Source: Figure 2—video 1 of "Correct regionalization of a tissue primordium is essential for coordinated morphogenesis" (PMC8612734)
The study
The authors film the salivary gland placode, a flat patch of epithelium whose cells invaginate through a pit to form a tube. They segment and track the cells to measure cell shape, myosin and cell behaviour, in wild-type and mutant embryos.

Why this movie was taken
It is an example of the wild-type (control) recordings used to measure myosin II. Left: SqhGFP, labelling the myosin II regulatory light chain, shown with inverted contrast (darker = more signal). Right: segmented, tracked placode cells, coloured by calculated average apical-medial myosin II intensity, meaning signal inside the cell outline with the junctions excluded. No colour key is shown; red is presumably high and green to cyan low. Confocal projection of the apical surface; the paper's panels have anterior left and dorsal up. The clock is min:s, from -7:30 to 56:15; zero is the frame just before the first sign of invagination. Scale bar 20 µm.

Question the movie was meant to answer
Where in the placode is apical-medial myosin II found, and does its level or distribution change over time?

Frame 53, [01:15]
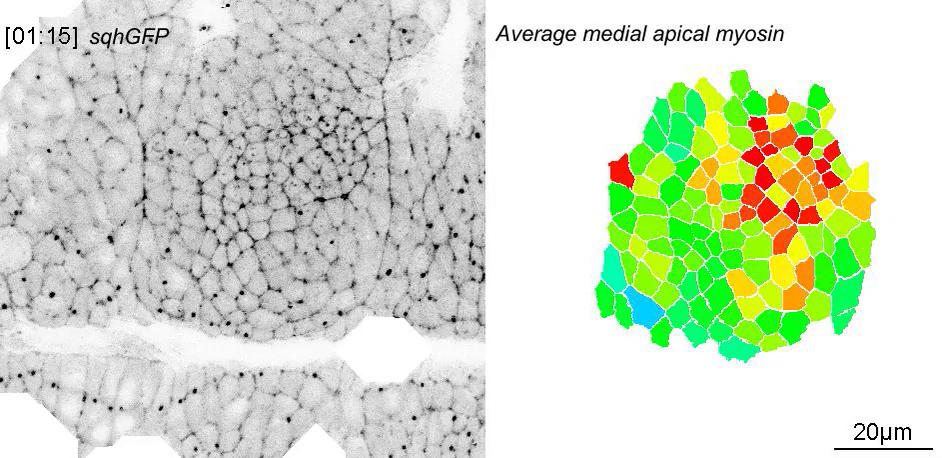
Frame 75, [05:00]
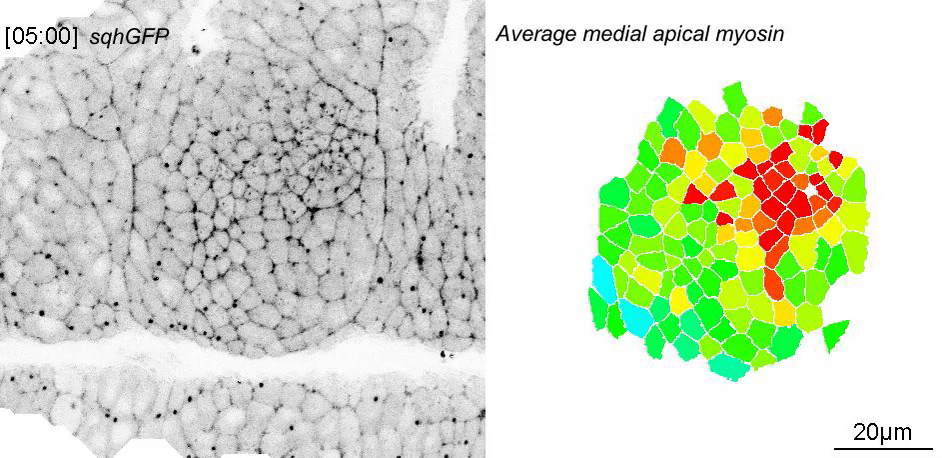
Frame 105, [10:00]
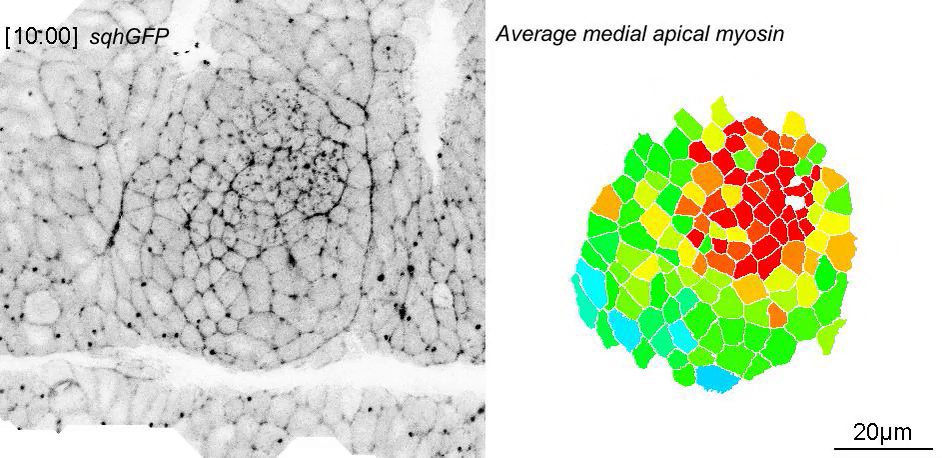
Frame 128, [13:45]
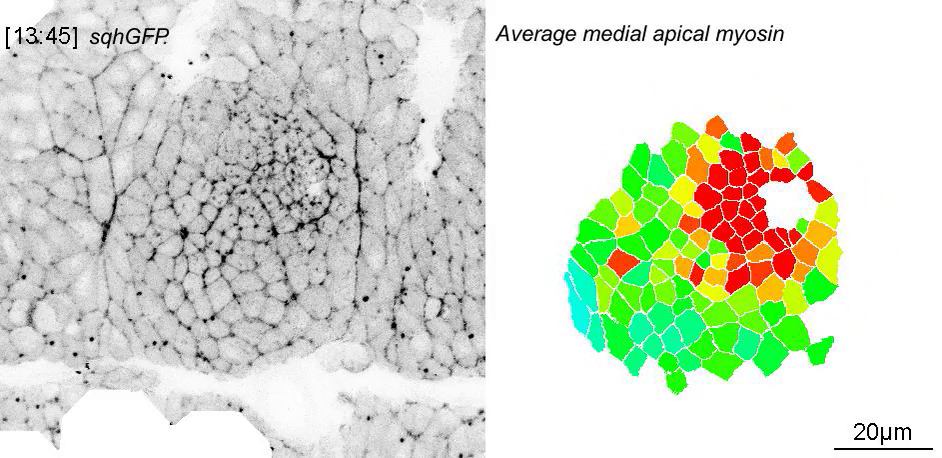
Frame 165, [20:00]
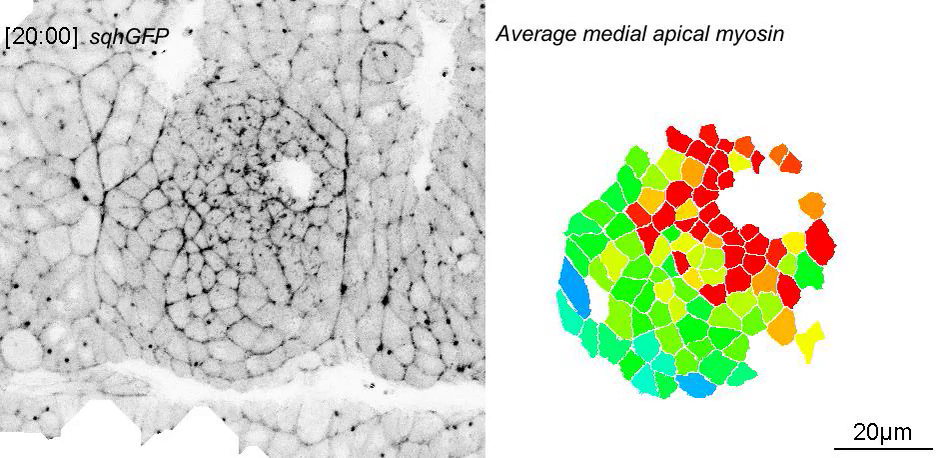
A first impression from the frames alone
The high-medial-myosin state moves through the placode as a front, at roughly constant distance from the pit, while its member cells are replaced. Seen: the high domain grows from a dorsal-posterior patch, takes in anterior and dorsal neighbours by 10:00, and is a pit-hugging crescent from 17:30. It is still there at 32:30 and 42:30, after most of the original cells have left the map. Cells well away from the mouth mostly stay low until the mouth approaches. Inference: cells pass through a contractile state in turn, as in a travelling wave, rather than belonging to one fixed contractile group. A transcriptional prepattern arriving late, a diffusible or relayed signal, or stretch from constricting neighbours could each drive it. Group fluctuations and loss of tracking near the rim blur the front.

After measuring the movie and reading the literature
Cells switch on myosin nearing the pit
In one filmed fly embryo, cells of the forming salivary gland raise their contractile motor signal in turn as they come within roughly 16 micrometres of the opening they sink into, which the source paper already reports and plots.

First, what is missing. Nothing in these movies perturbs the tissue, so the cause is untested, and I tracked cells in one embryo only. My attempt to separate a distance cue from a preset clock failed, because current and starting distance correlate at about 0.95.

The salivary gland placode turns a flat disc into a tube by feeding cells through a pit. The first reader saw the patch of high apical-medial myosin stay beside the pit while its member cells change. That is correct, and it is the source paper's own result.

I segmented the coloured map, checked it against the raw SqhGFP panel (rho 0.70) and followed cells by optical flow. The domain fills in for about 15 minutes, then reaches 15-18 µm from the mouth until it thins after 50 min. 0 of 16 high cells at 32:30 and 0 of 19 at 42:30 were high at 01:15. Tracking could see persistence over 7.5 min (11 of 14). An onset was found in 83 of 115 cells, ordered by starting distance (rho 0.89; shuffle at most 0.39), at 16 ± 4 µm for onsets after 5 min. That distance moves from 13 to 18 µm with the threshold, 32 cells show no onset, and single cells fluctuate (6 of 12 high at 01:15 were high 7.5 min later).

Both other control movies show the band beside the mouth, but in one it narrows late. In both hkb movies I saw no such band by eye.

So cells do enter a high-myosin state in turn. 'Travelling wave' is only partly right: relative to the mouth the domain stands still and tissue flows through it, and no relay between cells is shown. Shrinkage also counts against a simple switch. In 38 cells, mean rose 1.40 times while area fell to 0.66, leaving total signal at 0.87-1.31 times depending on background. Yet at equal apical area, near cells are far more often high (0.73 against 0.02).

The paper describes a 'standing wave' through which cells flow, with the medial myosin peak at a near-fixed position to the pit edge. Figure 2D plots it. It proposes Fkh, Hkb and Fog upstream, with possible mechanical feedback. Earlier papers tied medial myosin near the pit to constriction and to Fkh and Fog. What remains is the total-against-mean question, and this display-scaled video cannot settle it.

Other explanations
(1) Fixed contractile group: excluded in this embryo; 0 of 16 and 0 of 19 late high cells were high at 01:15.
(2) Preset clock graded by starting position instead of a distance cue: not excluded. Current and starting distance correlate at 0.94-0.95; joint weights -0.49 against -0.29 (15-30 min) and -0.42 against -0.30 (30-45 min) barely separate them. Onset also follows time of disappearance (rho 0.89), as either predicts. About 35%.
(3) Concentration by shrinkage: against my reading, total medial signal within 38 cells changed only 0.87-1.31x, and 1.03x around onset in 57 cells. It does not explain differences between cells of equal area. About 10% as sole cause, about 50% as a large contributor.
(4) Relay or stretch from constricting neighbours: compatible, untested. About 25%, not exclusive of the others.
(5) Display or tracking artefact: raw panel agrees (0.70), shuffle fails, order holds at 5 thresholds (0.86-0.88). Saturation hides peaks inside the band; residual junctional signal in small cells or tilt at the rim could inflate means. Under 5% for the whole pattern.

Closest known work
Nearest: PMC8612734 (source, opened). Same finding, same kind of data, probably the same movie for Figure 2D. Left over: backtrace counts, a per-cell onset distance, and the total-against-mean comparison; these refine and do not add a new phenomenon.
PMC6089598 (opened, passages): Sanchez-Corrales 2018; medial myosin and constriction near the pit, intercalation far away, at early stages; quantified junctional myosin and not late far cells.
PMC5338918 (opened, passages): Chung 2017; apicomedial myosin appears with coordinated constriction and depends on Fkh and Fog; compares stages and does not track cells.
PMC4064686 (not found in full; Booth 2014, title and abstract opening only): medial actomyosin and microtubules in the placode.
Bailles 2019 (not found in the search; known here only as cited in the source): a constriction wave in the endoderm, started by Fog and propagated by mechanical feedback.

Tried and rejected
First segmentation by saturation merged cells; replaced by watershed. Nearest-centroid linking broke tracks (median 3 frames); replaced by optical flow. Posterior-anterior asymmetry was not kept because the raw panel does not support it. Automatic mouth detection was wrong or absent in other4 at 10.9, 17.0, 35.3, 41.6 and 78.4 min and in the last frame of other3; those rows are ignored. Before 16:15 the mouth is a back-carried point, so early distances are less sure than later ones to the mouth edge. Separating current from starting distance by regression was tried and was inconclusive.

